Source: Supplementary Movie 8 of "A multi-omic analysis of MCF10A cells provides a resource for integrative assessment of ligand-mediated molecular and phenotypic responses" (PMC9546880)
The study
The authors treat MCF10A cells, a non-transformed human mammary epithelial line, with one of several extracellular ligands and measure molecular and cellular responses over 48 h.

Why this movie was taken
It is the OSM (oncostatin M, an IL6-family cytokine) condition without inhibitor, the comparison for a companion movie of OSM plus the JAK/STAT inhibitor ruxolitinib. Cells were plated on collagen-1 in growth medium, then moved to medium lacking EGF and insulin; OSM (10 ng/ml) was added at 0 h. Single grey panel of label-free phase contrast, IncuCyte, 10X objective. The methods also mention a red nuclear dye for counting cells, but no colour is seen in the two frames checked. Labels read "MCF10A OSM" with a clock in hours, 0.0 to 48.0 hr; one image every 30 min, 97 frames. No scale bar is seen in those frames.

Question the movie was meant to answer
How do the number, arrangement, shape and movement of the cells behave over 48 h after OSM is added?

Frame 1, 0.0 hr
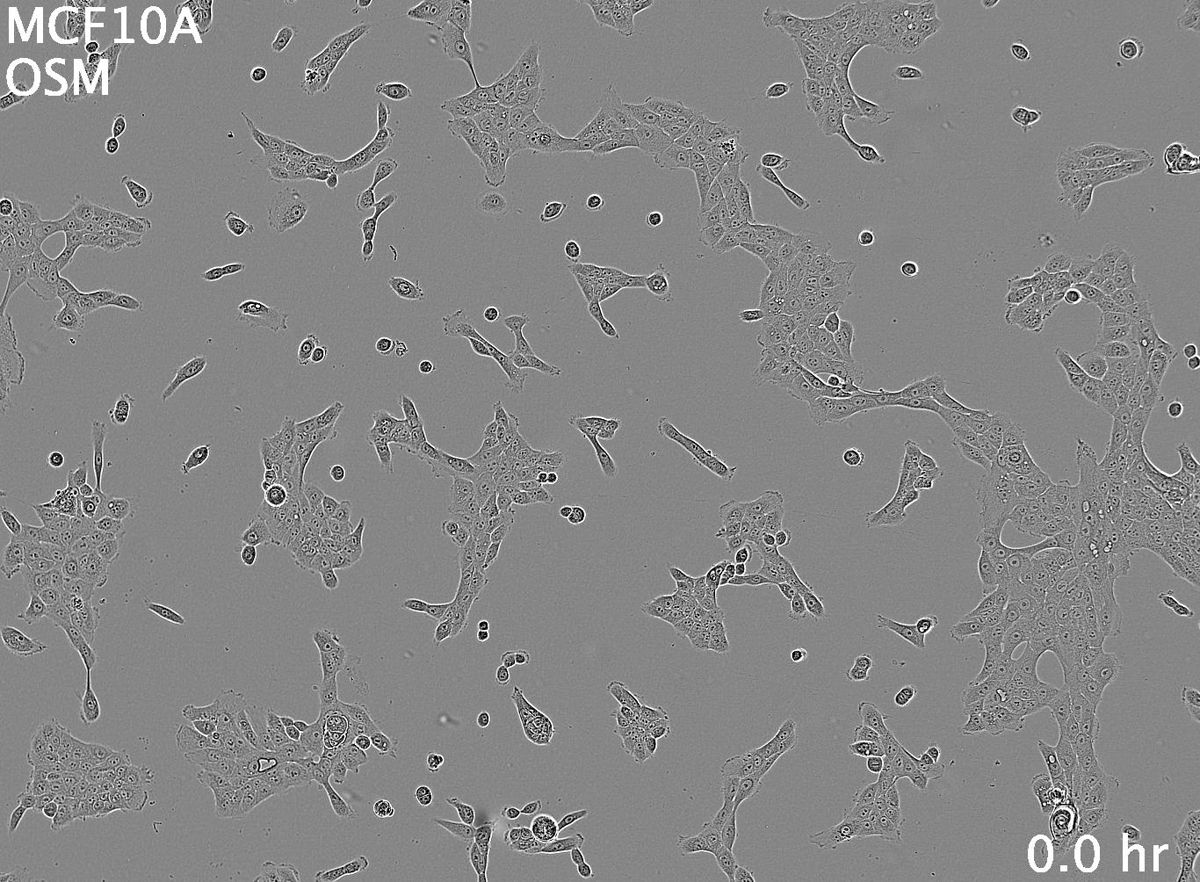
MCF10A cells are non-transformed mammary epithelial cells that crawl on the collagen-1 they grip through integrins and bind neighbours through cadherin junctions, so crawling and cohesion together set how they are arranged. Their growth normally depends heavily on EGF and insulin, both now withdrawn. OSM signals instead through receptors containing gp130, which activate JAK kinases and STAT3 and can also feed into MAPK and PI3K pathways. The movie asks what that input does to cell number, shape, cohesion and movement when the usual growth factors are missing.

At 0 h the cells show their starting state, before OSM could have reshaped them. Most have joined flat, one-layer islands and branching strands, where polygonal cells meet at tight borders, while cells at strand tips and bridges are stretched, probably by traction and pulling between neighbours. Many others sit alone or in pairs, some spindle-shaped and spread, others round and phase-bright. The round ones could be poorly spread, dividing or dying, and the closely apposed pairs may be recent daughters; one frame cannot decide. A few islands hold large, round, bright-rimmed bodies, perhaps vacuoles or engulfed cells. Wide stretches of bare collagen remain, leaving the cells room to spread, migrate, merge or divide.

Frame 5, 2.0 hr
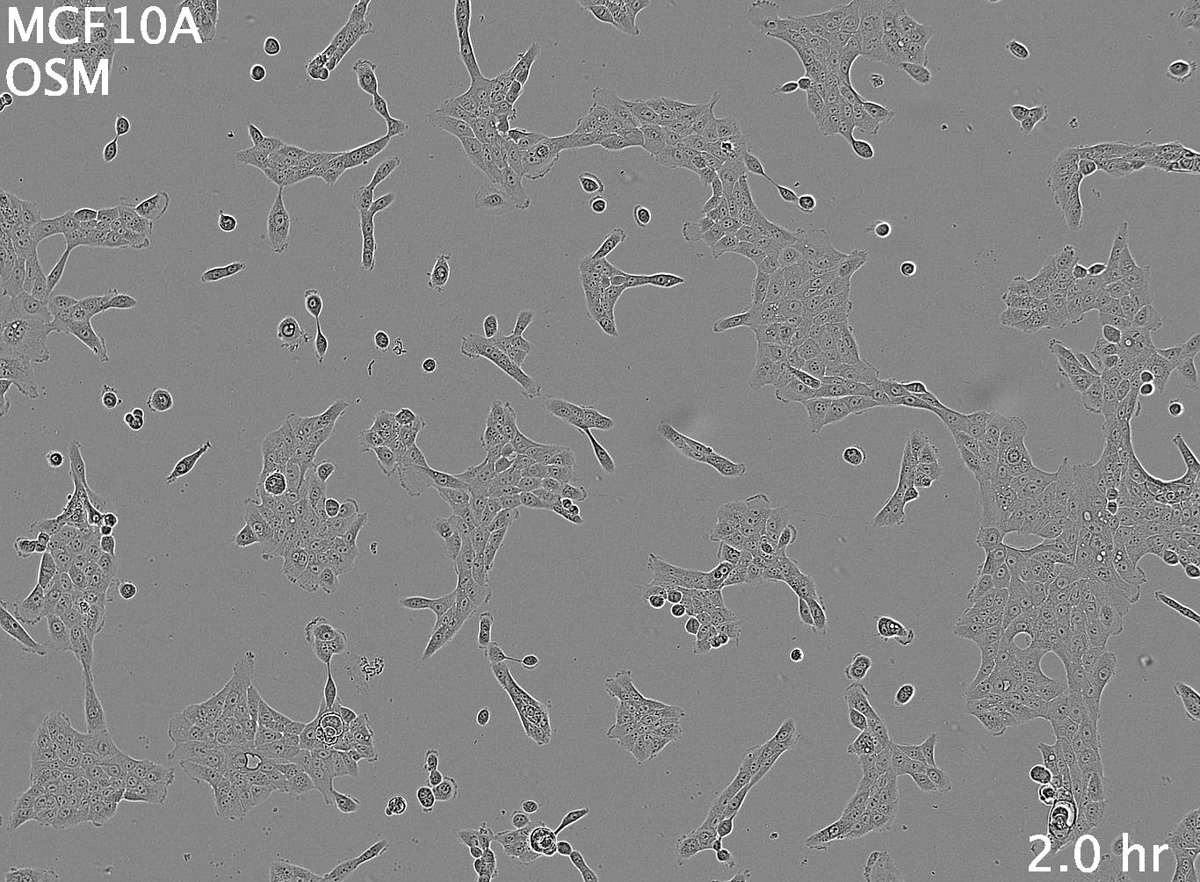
The MCF10A cells are mostly continuing what they were already doing, crawling, dividing and joining neighbours, and nothing here is yet clearly an OSM effect. STAT3 phosphorylation usually occurs within minutes, but new gene products take hours to change behaviour, so these cells were probably committed to division while still in growth medium. Several cells show what looks like mitosis: in the strands on the left, paired round cells appear for a single half-hour step, then flatten back among their neighbours. One close pair stretches apart until only a thin bridge links the two cells, supporting the earlier guess that such pairs are daughters, though crawling neighbours could look similar.

The islands also join: tip cells extend from one and reach another, as in the lower left, where two islands and the strand above now touch. Other cells round up without visibly dividing, and a granular body beside one island is possibly a dying cell.

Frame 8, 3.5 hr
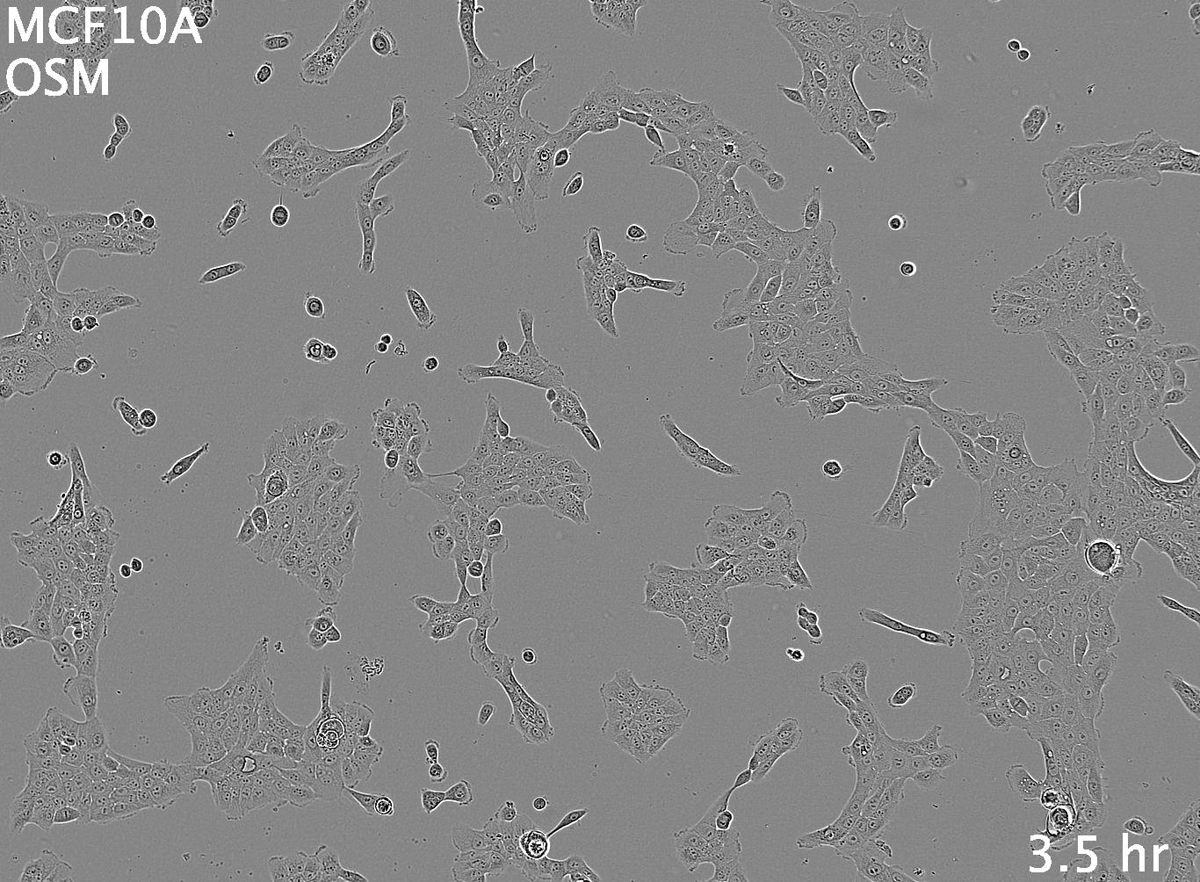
The MCF10A cells are still cohesive and motile, and spreading is now packing the islands more smoothly. Round cells crowded on the lower central island flatten into its layer within the first hour, and the slit in the large right-hand sheet closes by 3.0 h, probably as neighbours extend over the collagen and rebuild cadherin contacts. The centre-left strands also link up, although the bridge from one lower-left island draws out to a thread at 2.5 h and is gone by 3.0 h, so joining is not one-way.

Division continues: a round pair in the upper central island at 2.5 h is soon flat again. Rounding alone is not mitosis, since one isolated cell goes from round to elongated and back without splitting. Two cells at the tip of the lower central island's arm come loose as the arm shortens, and by 3.0 h a round trio lies there on bare collagen, so one of them has probably divided on release.

In the right-hand sheet, a broad, flat cell holding several small vesicles at 2.5 h has become a large sphere with dark, granular contents and a bright rim by 3.0 h. It has the look of the smaller round cells, so an unusually large, perhaps polyploid cell rounding up, possibly for mitosis, fits better than a vacuole. No distinctly OSM-driven change is evident yet.

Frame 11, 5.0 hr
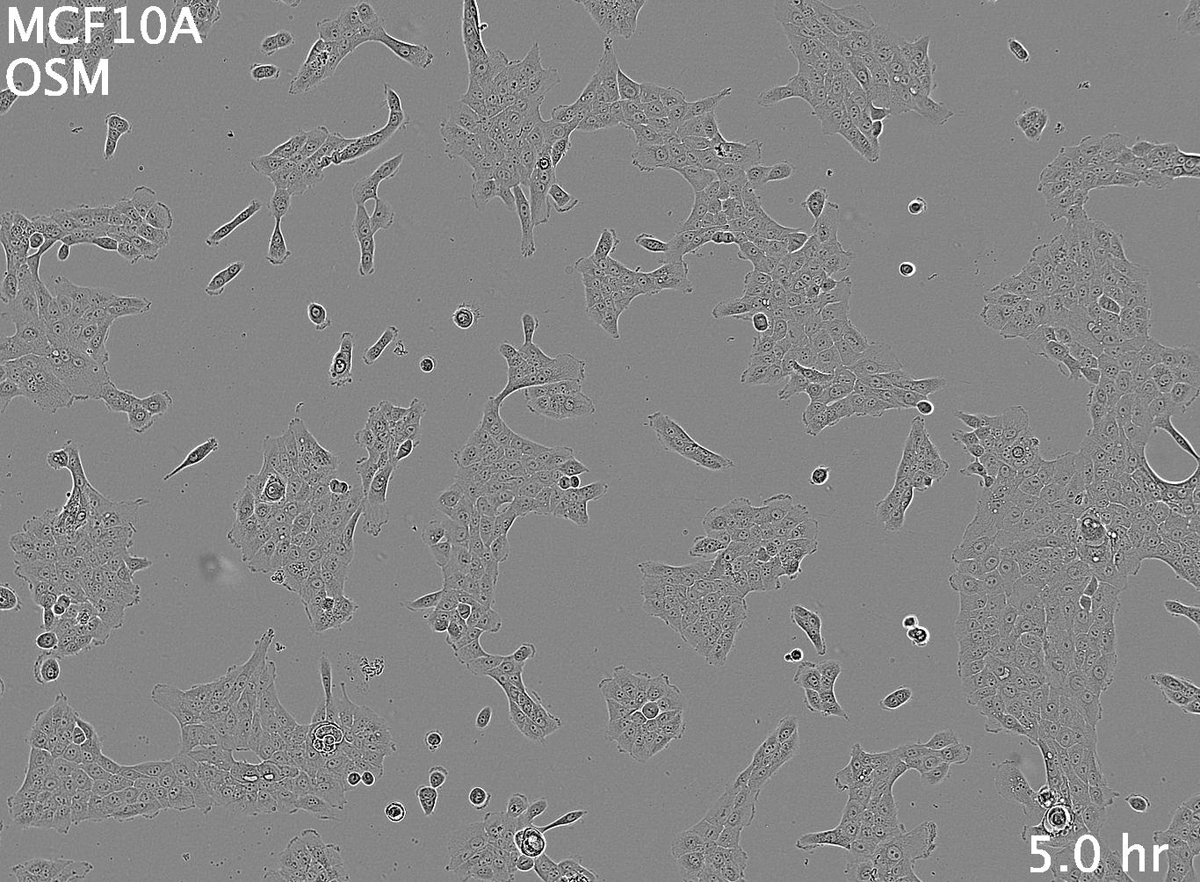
The MCF10A cells keep remodelling their contacts, with small groups drawn into larger islands while overstretched bridges fail. A round trio touches the tip of the left-central island by 4.0 h and then flattens into it; an isolated pair and a short chain join the left-hand islands similarly, probably by protrusion, traction and new cadherin contacts. Against this, the bridge to the large right-hand sheet parts by 4.5 h, as does the strand between the left-edge island and the one below it, suggesting that pulling sometimes exceeds adhesion.

Division continues: one isolated round cell beneath the upper-left strand becomes two by 4.0 h, and its likely daughters spread into contact with that strand. A long spindle on the right retracts into a round pair, though without visible cleavage that could also be detachment.

The large round cell in the right-hand sheet breaks into lobes at 4.5 h and begins to flatten, leaving its vesicles among them, as a large cell leaving an extended mitosis would; a clean division is not visible. In a lower-left island a pale inclusion gives way to a round cell at 4.0 h and to two smaller inclusions by 4.5 h, perhaps one vacuole shared between two daughters. No OSM-specific change is yet separable.

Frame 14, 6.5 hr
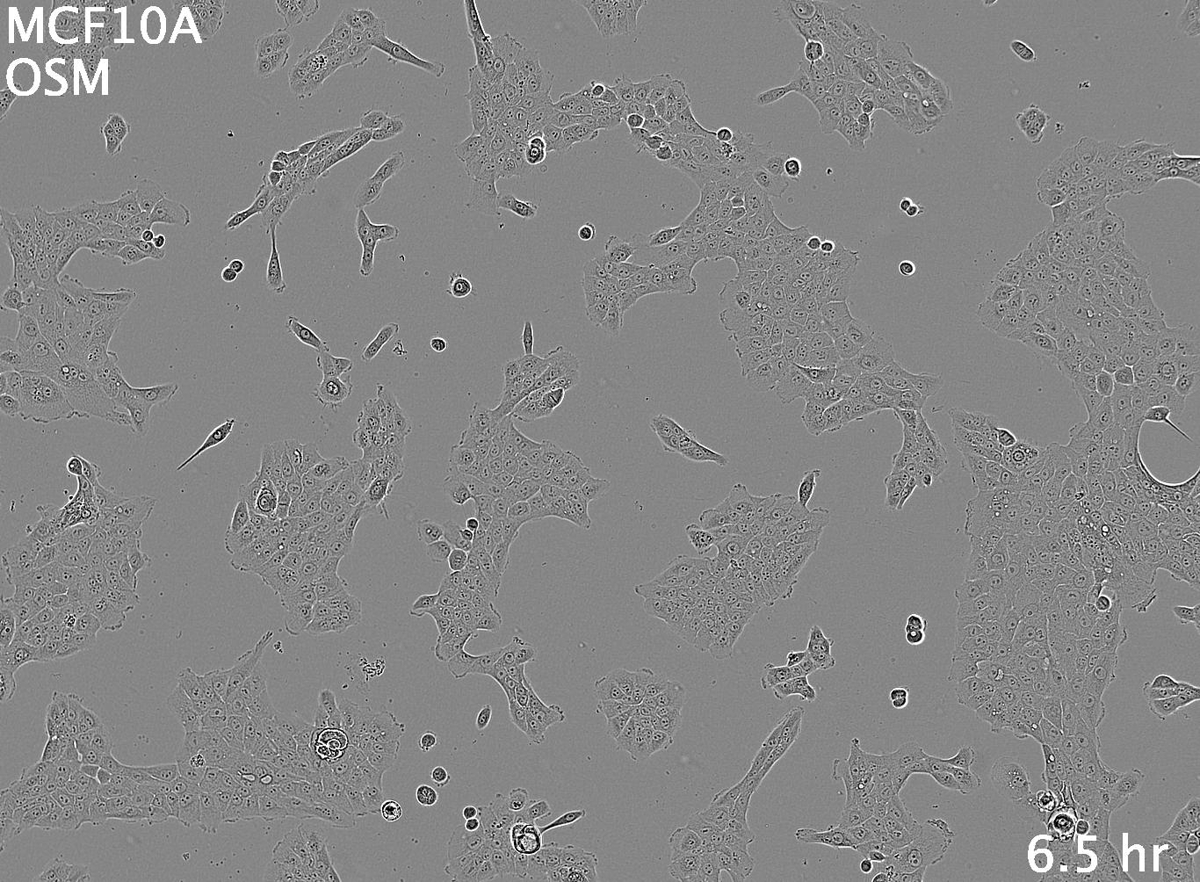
The MCF10A cells are still spreading and gathering into cohesive sheets, and docking again outweighs breakage; cells now cover about half of the collagen, against 38% at 0 h. The two left-edge arms close into one sheet, and the small right-central island links to the strand above by 5.5 h, through one cell stretched between them. The lower central island fills its notch, and a formerly isolated round cell now clings to its upper edge. An elongated pair also joins the upper-left strand, and a stretched cell trailing from the island beside it shortens back toward its neighbours. Crawling, cadherin adhesion and actomyosin tension probably produce this together.

Division probably continues without added EGF or insulin. An isolated round cell right of centre becomes two by 6.0 h, and round pairs within the left-central and central islands flatten within a half-hour step. OSM support or earlier commitment could each explain this.

The large cell in the right-hand sheet goes on spreading, paler and broader at 5.5 h, until by 6.0 h only its vesicles mark the place. It rounded once, for about two hours, and then rejoined the layer. Nothing yet isolates an OSM effect.

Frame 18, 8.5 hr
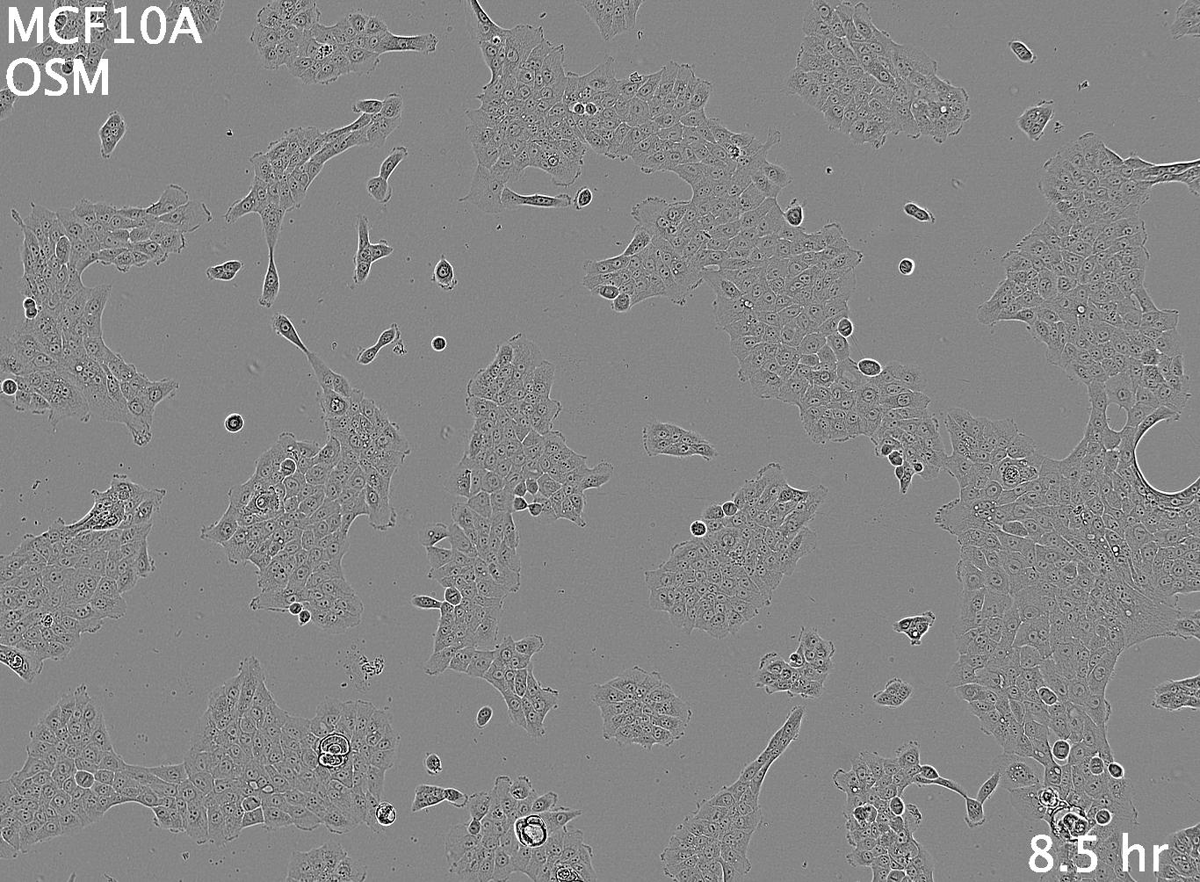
The MCF10A cells are shifting from stretched chains toward broader, more compact groups, and the first, fast phase of spreading is ending. Coverage of the collagen has risen from 38% at 0 h to about 50%, which takes protrusion at the island edges as well as cadherin contacts and shared actomyosin tension. OSM could contribute at most in part, since spreading and docking began at once. The upper-left strand widens as its elongated cells become polygonal. The short chain above the left-central island meets that island by 8.0 h and becomes its tapered tip, and the isolated spindle-shaped group right of centre draws in. The upper central arms also fill much of the notch between them. In contrast, the lower-right island pulls back behind a thin arm, its cells bunching up and rounding.

Division probably continues: a round pair in the left-central island at 7.5 h is flat by 8.0 h, and a protruding cell at its lower edge gives way to a round pair at 8.5 h. An isolated spindle cell nearby rounds by 7.0 h yet stays single for 1.5 h, so prolonged mitosis or weakened adhesion both remain possible.

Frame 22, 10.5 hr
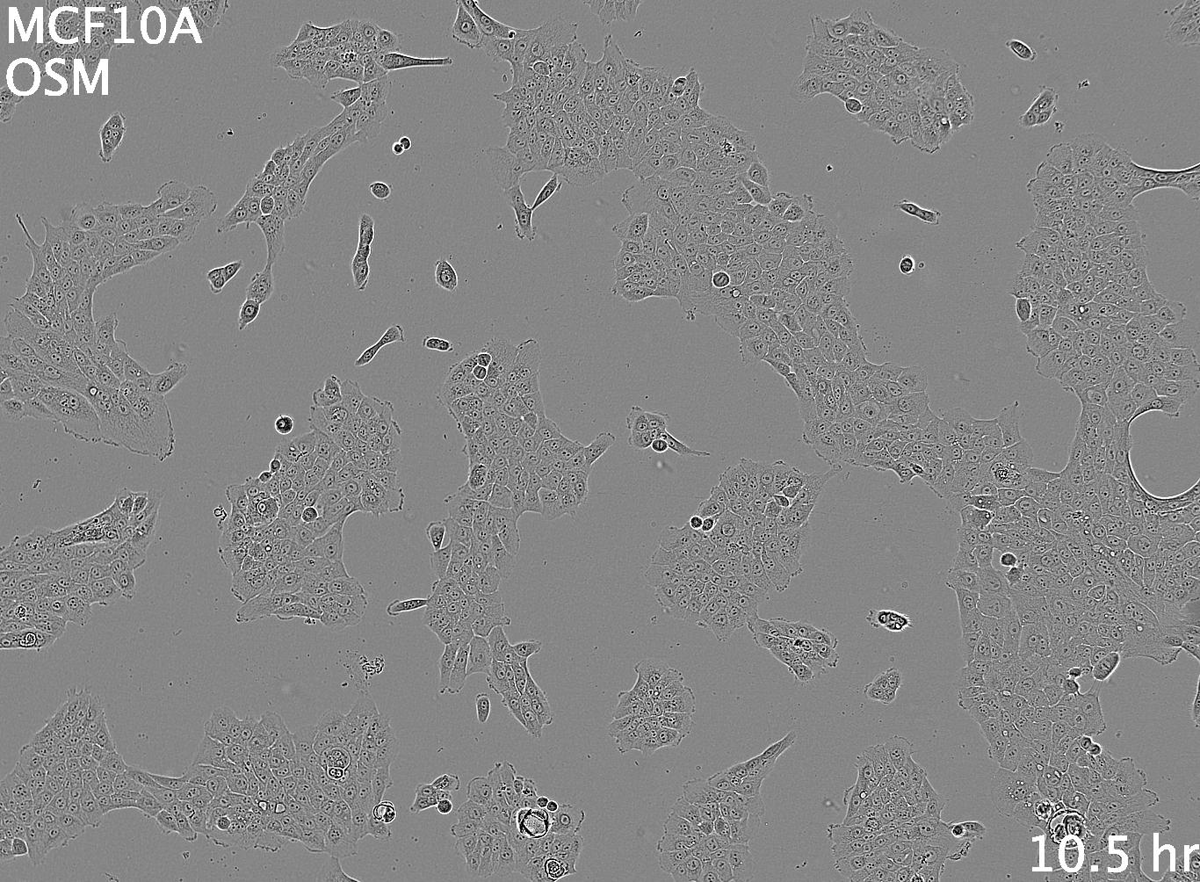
The MCF10A cells keep consolidating, while individual edge cells still trade partners. The upper central sheet meets the right-hand sheet by 9.5 h, restoring along a broad front the bridge that parted at 4.5 h, and the right-central island, whose notch filled earlier, touches the underside of this junction by 10.5 h. The two upper-central arms also close their notch into one continuous sheet, as protrusion and cadherin contact would produce. The left-edge sheet's pointed lower tip fans into a broad front after 9.5 h, led by very large, flat cells with wide lamellipodia. The left-central island's tapered tip does not hold: its thin link snaps by 9.5 h, the end cell joins the strand above, and the remaining stub retracts. The lower-right island loses its arm and flattens, so its earlier bunching was temporary.

Division continues. The isolated round cell above the left-central island becomes two by 9.0 h, then spreads as a doublet. Further up, a loose pair separates; one cell rounds, then forms a round pair by 10.5 h. Another isolated cell nearer the island elongates and rounds again without splitting, so its rounding reflects changing adhesion. OSM may support this cohesion, but this movie alone cannot show it.

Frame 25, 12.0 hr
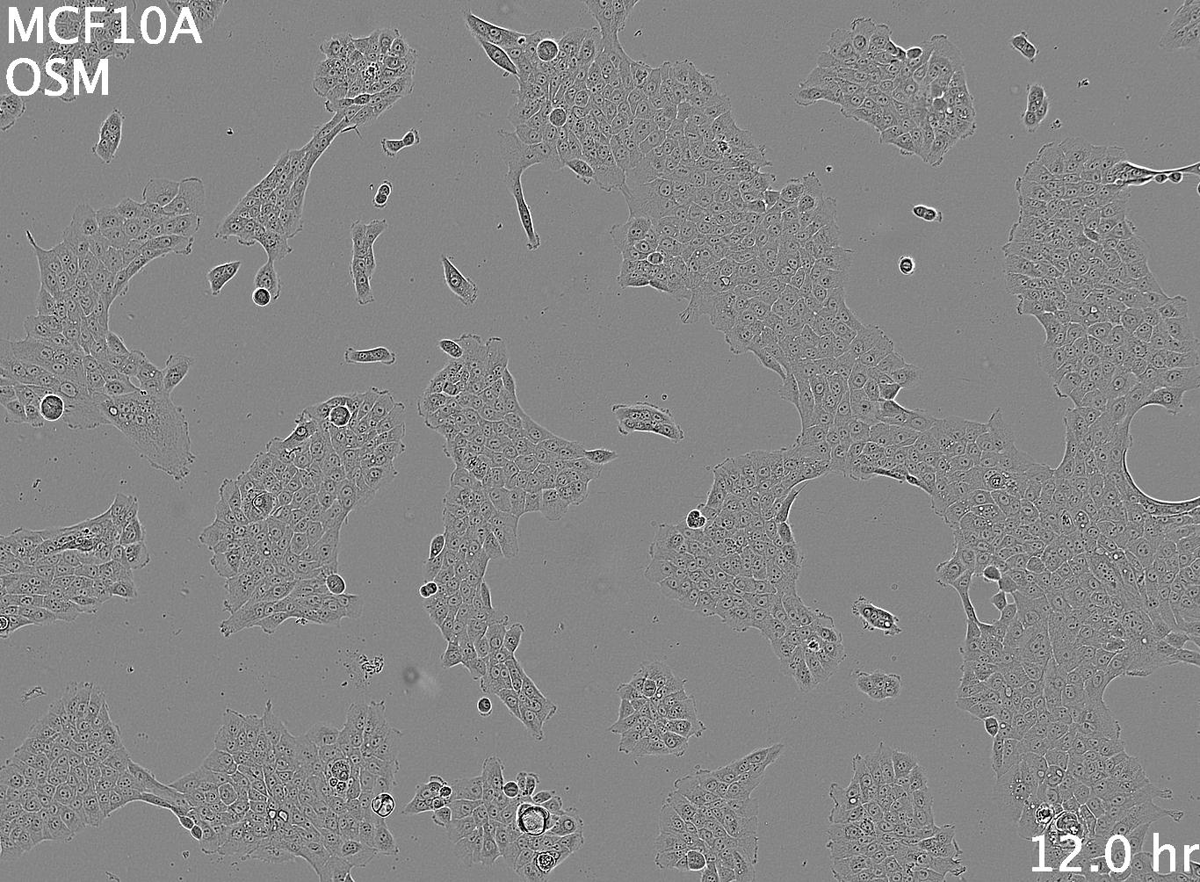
The MCF10A cells are pulling small groups into smooth, compact clusters and thickening the bridges between sheets, while tension strains weaker links. The right-central island becomes continuous by 11.5 h with the bridge that joins the upper central and right-hand sheets, and that bridge broadens. The cluster between the central islands retracts its tail and packs tightly by 11.5 h, as shared cadherin and actomyosin tension would produce. Single cells are recruited too: the one above the left-central island that repeatedly rounded without splitting joins its edge by 11.5 h, and an oval cell or doublet meets the top of the central island.

Against this, gaps open in the right-hand sheet's edge, and the upper-left strand and lower-left bridge thin. In the left-edge sheet a large, flat cell, apparently with more than one nucleus, rounds into a dark sphere by 11.5 h, probably entering mitosis.

An isolated round cell beside the upper-left strand becomes two by 11.5 h, and the nearby round pair spreads as a doublet, supporting their origin as daughters. The right-central island's round pair stays rounded, however, so delayed spreading or poor attachment is possible. Stronger cohesion would fit OSM, but remains unproven here.

